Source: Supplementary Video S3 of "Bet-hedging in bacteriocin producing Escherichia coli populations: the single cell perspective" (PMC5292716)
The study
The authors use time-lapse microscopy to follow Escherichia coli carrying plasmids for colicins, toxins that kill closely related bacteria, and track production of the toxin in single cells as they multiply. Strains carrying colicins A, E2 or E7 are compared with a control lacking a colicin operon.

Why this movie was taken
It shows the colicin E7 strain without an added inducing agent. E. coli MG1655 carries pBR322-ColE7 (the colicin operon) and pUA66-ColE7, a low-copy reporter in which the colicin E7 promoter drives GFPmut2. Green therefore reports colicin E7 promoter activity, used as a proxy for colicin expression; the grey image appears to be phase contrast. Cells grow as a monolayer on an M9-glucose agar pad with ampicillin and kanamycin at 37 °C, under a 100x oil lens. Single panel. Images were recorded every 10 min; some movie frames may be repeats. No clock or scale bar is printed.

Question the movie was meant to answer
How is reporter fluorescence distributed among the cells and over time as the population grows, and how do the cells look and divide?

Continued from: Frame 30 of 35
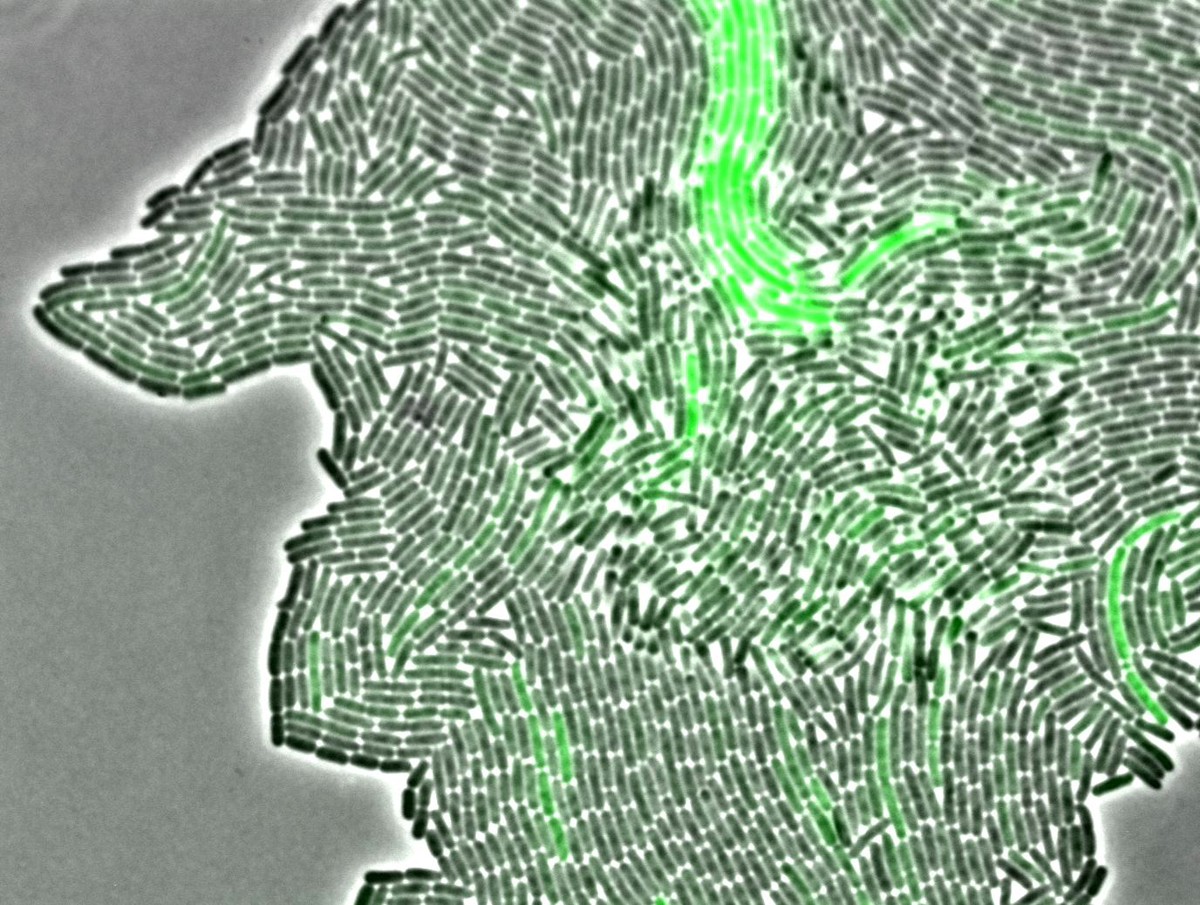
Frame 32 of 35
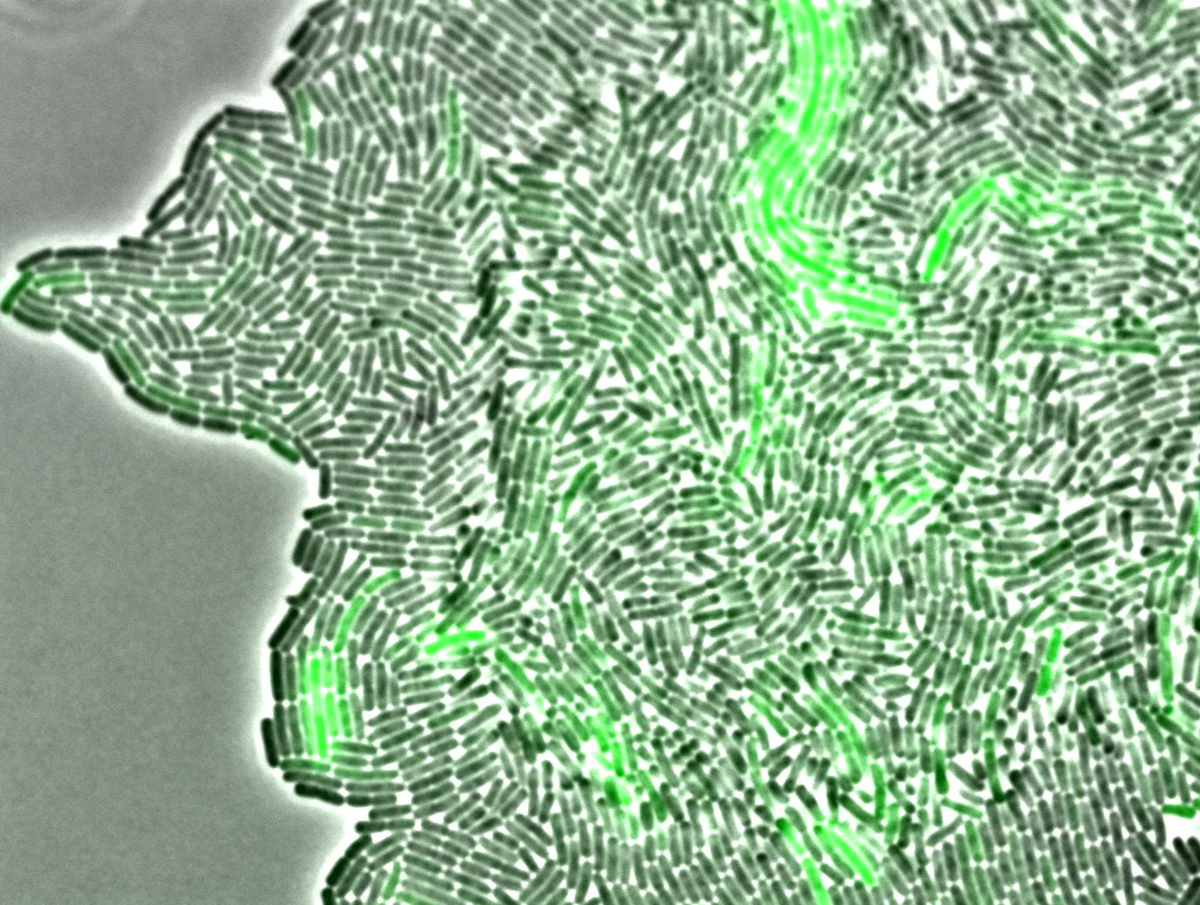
The colony has started several new colicin E7 bursts, near its margin and in the lower lobe, while the second layer spreads through most of the interior. On the shoulder below the pointed left lobe, a short file just inside the edge was already faintly fluorescent and fired strongly within one frame. One frame later it was a block of several parallel bright rows. The bright area rose more than 2.5-fold while one frame of growth adds about a third, so neighbouring files, probably kin, must have brightened too. A separate cell pair nearby lit up as well. In the lower lobe, weak files and one strong file flared just ahead of the bilayer front and became bright clusters as it reached them.

The marginal cells and the strong lower file fired while still in the monolayer, so stacking cannot explain their signal. Lying far from the original lineage, they favour independent spontaneous induction over spread from old producers, and show that central crowding is not required.

The bilayer front has overrun much of the lower lobe's ordered rows, leaving mainly the outer lobes single-layered. The original bright lineage persists but looks patchier, with dimmer cells interleaved, probably from overlap, mixing or uneven shutdown. Broad weak fluorescence rose with the background, so it does not establish colony-wide induction. No lysis is evident.

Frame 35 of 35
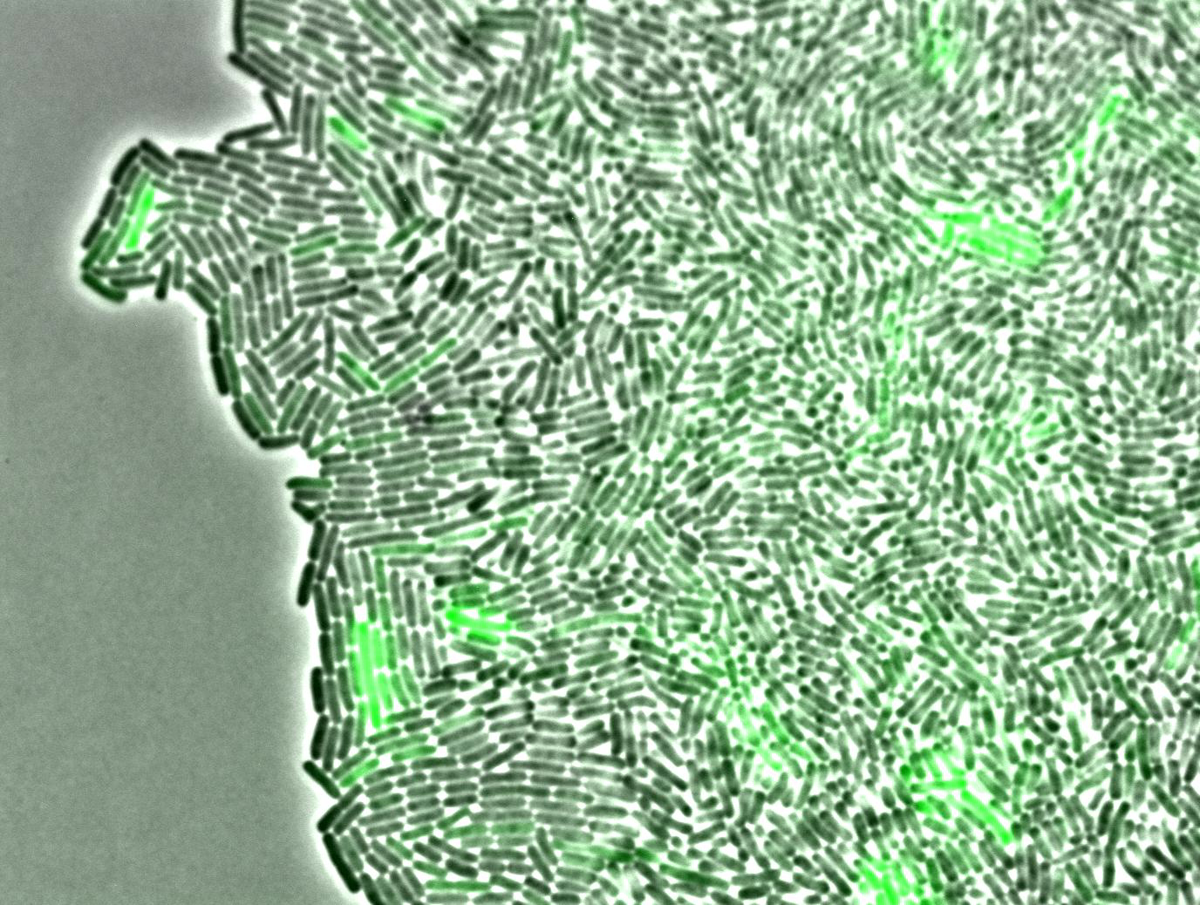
The colony now grows mainly by layering, and its strong colicin E7 producers remain a minority of kin clusters. The second layer has replaced most of the remaining ordered interior rows and is entering the outer lobes. The left lobe's tip became blunt as its cells rotated and buckled, but it did not retreat: against the agar it kept advancing while the field of view moved. Outward steps nevertheless shrank. The lower margin advanced about one cell length early on and only about a third of that in the last frame. Growth diverted into the second layer probably explains this, since in other E. coli microcolonies area growth slows once cells leave the plane (PMC4208374); nutrient or oxygen limitation remains possible.

The original bright lineage lost most of its visible band within one frame, far too fast for GFP dilution. Its inner end stays sharp while a blurred patch remains farther along, so burial or defocus in the bilayer is likeliest; local lysis cannot be excluded, though no empty ghosts are evident.

The marginal block stays intact, with dimmer flanks as expected from uneven shutdown and dilution. The curved producer inside the colony now appears as several short bright segments, consistent with division after induction. At the lobe tip, a weakly fluorescent file held a raised level for several frames and then fired within the last one. Promoter firing thus recurs sporadically, usually without visible death.

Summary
Colicin E7 producers arise here as rare, heritable bursts within a colony of mostly dim cells. In other work, LexA represses this promoter until DNA damage activates RecA. Times assume 10 min per frame.

One evenly fluorescent founder divided and made eight cells by 100 min (frame 11). GFP dimmed in all descendants while its total stayed roughly constant, as dilution by growth predicts. Growth pressure buckled the chain into a sheet by 150 min, with doublings about every 24 min.

By about 200 min (frame 21), one longer cell had fired strongly. Its lineage kept growing, forming a bright band by 250 min, while weaker files kept inherited GFP. The band's core divided late, with clear septal gaps by 260-270 min. From about 270 min, crowded interior cells formed a second layer that spread outward. New bursts appeared beside the original lineage (290 min), near the margin and in the lower lobe (300 min), and at a lobe tip (340 min). Spontaneous SOS induction may explain many, but no frame shows DNA damage. In other work about 1.5% of cells carrying a colicin E7 reporter were bright without inducer, and about threefold fewer without RecA, so chance escape from LexA also contributes (PMC2994835).

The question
Reporter fluorescence is strongly uneven: most cells stay dim, a few kin clusters become intense, and others form weaker files. Early GFP falls almost uniformly (frames 1-11). Strong bursts then appear asynchronously (frames 21-35), and brightness follows ancestry more than position. Dim cells are mainly short, intact rods. The strongest producers run longer, with one unbroken bright file about three cell lengths long at frames 25-26, but it later divides (frames 27-28). No clear lysis appeared.

The movie answers this clearly for the monolayer and partly thereafter. Stacking adds fluorescence and can hide cells from frame 28, while colony parts leave the field. Promoter activity does not prove toxin release. In the companion control, which lacks the operon and carries a colicin E2 reporter, one cell file also fires strongly, so bursts need not depend on the toxin genes. With mitomycin C, the E7 strain becomes bright in most cells, so dim cells here are probably uninduced rather than unable to respond.

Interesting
First, the original bright lineage multiplies for at least 90 min (frames 21-30). Promoter firing may be separable from lysis, perhaps through CsrA control of the lysis protein (PMC4353708) or a mild SOS response, which delayed division would fit. I am confident in the growth, not the mechanism. A lysis-protein reporter, a death dye and a SulA reporter could test this.

Second, some bursts arise in kin that share a raised state: the central pair rises together (frames 26-28), the marginal file was faint a frame before firing and its neighbours followed (frames 30-32), and the lobe-tip file held raised GFP before firing (frames 32-35). An inherited state, such as unrepaired damage or plasmid copy number, might prime cells. I am moderately sure of the pattern. Lineage tracking with a constitutive second reporter and a plasmid-copy label, compared with recA or uncleavable-LexA strains, could test it.

Third, the second layer spreads faster than its cells could multiply (frames 28-30), so monolayer cells must be lifting. I am fairly sure of recruitment; compression as the cause is likely. Confocal stacks with varied agar stiffness could test it, and would show whether interior fluorescence exceeds stacking.

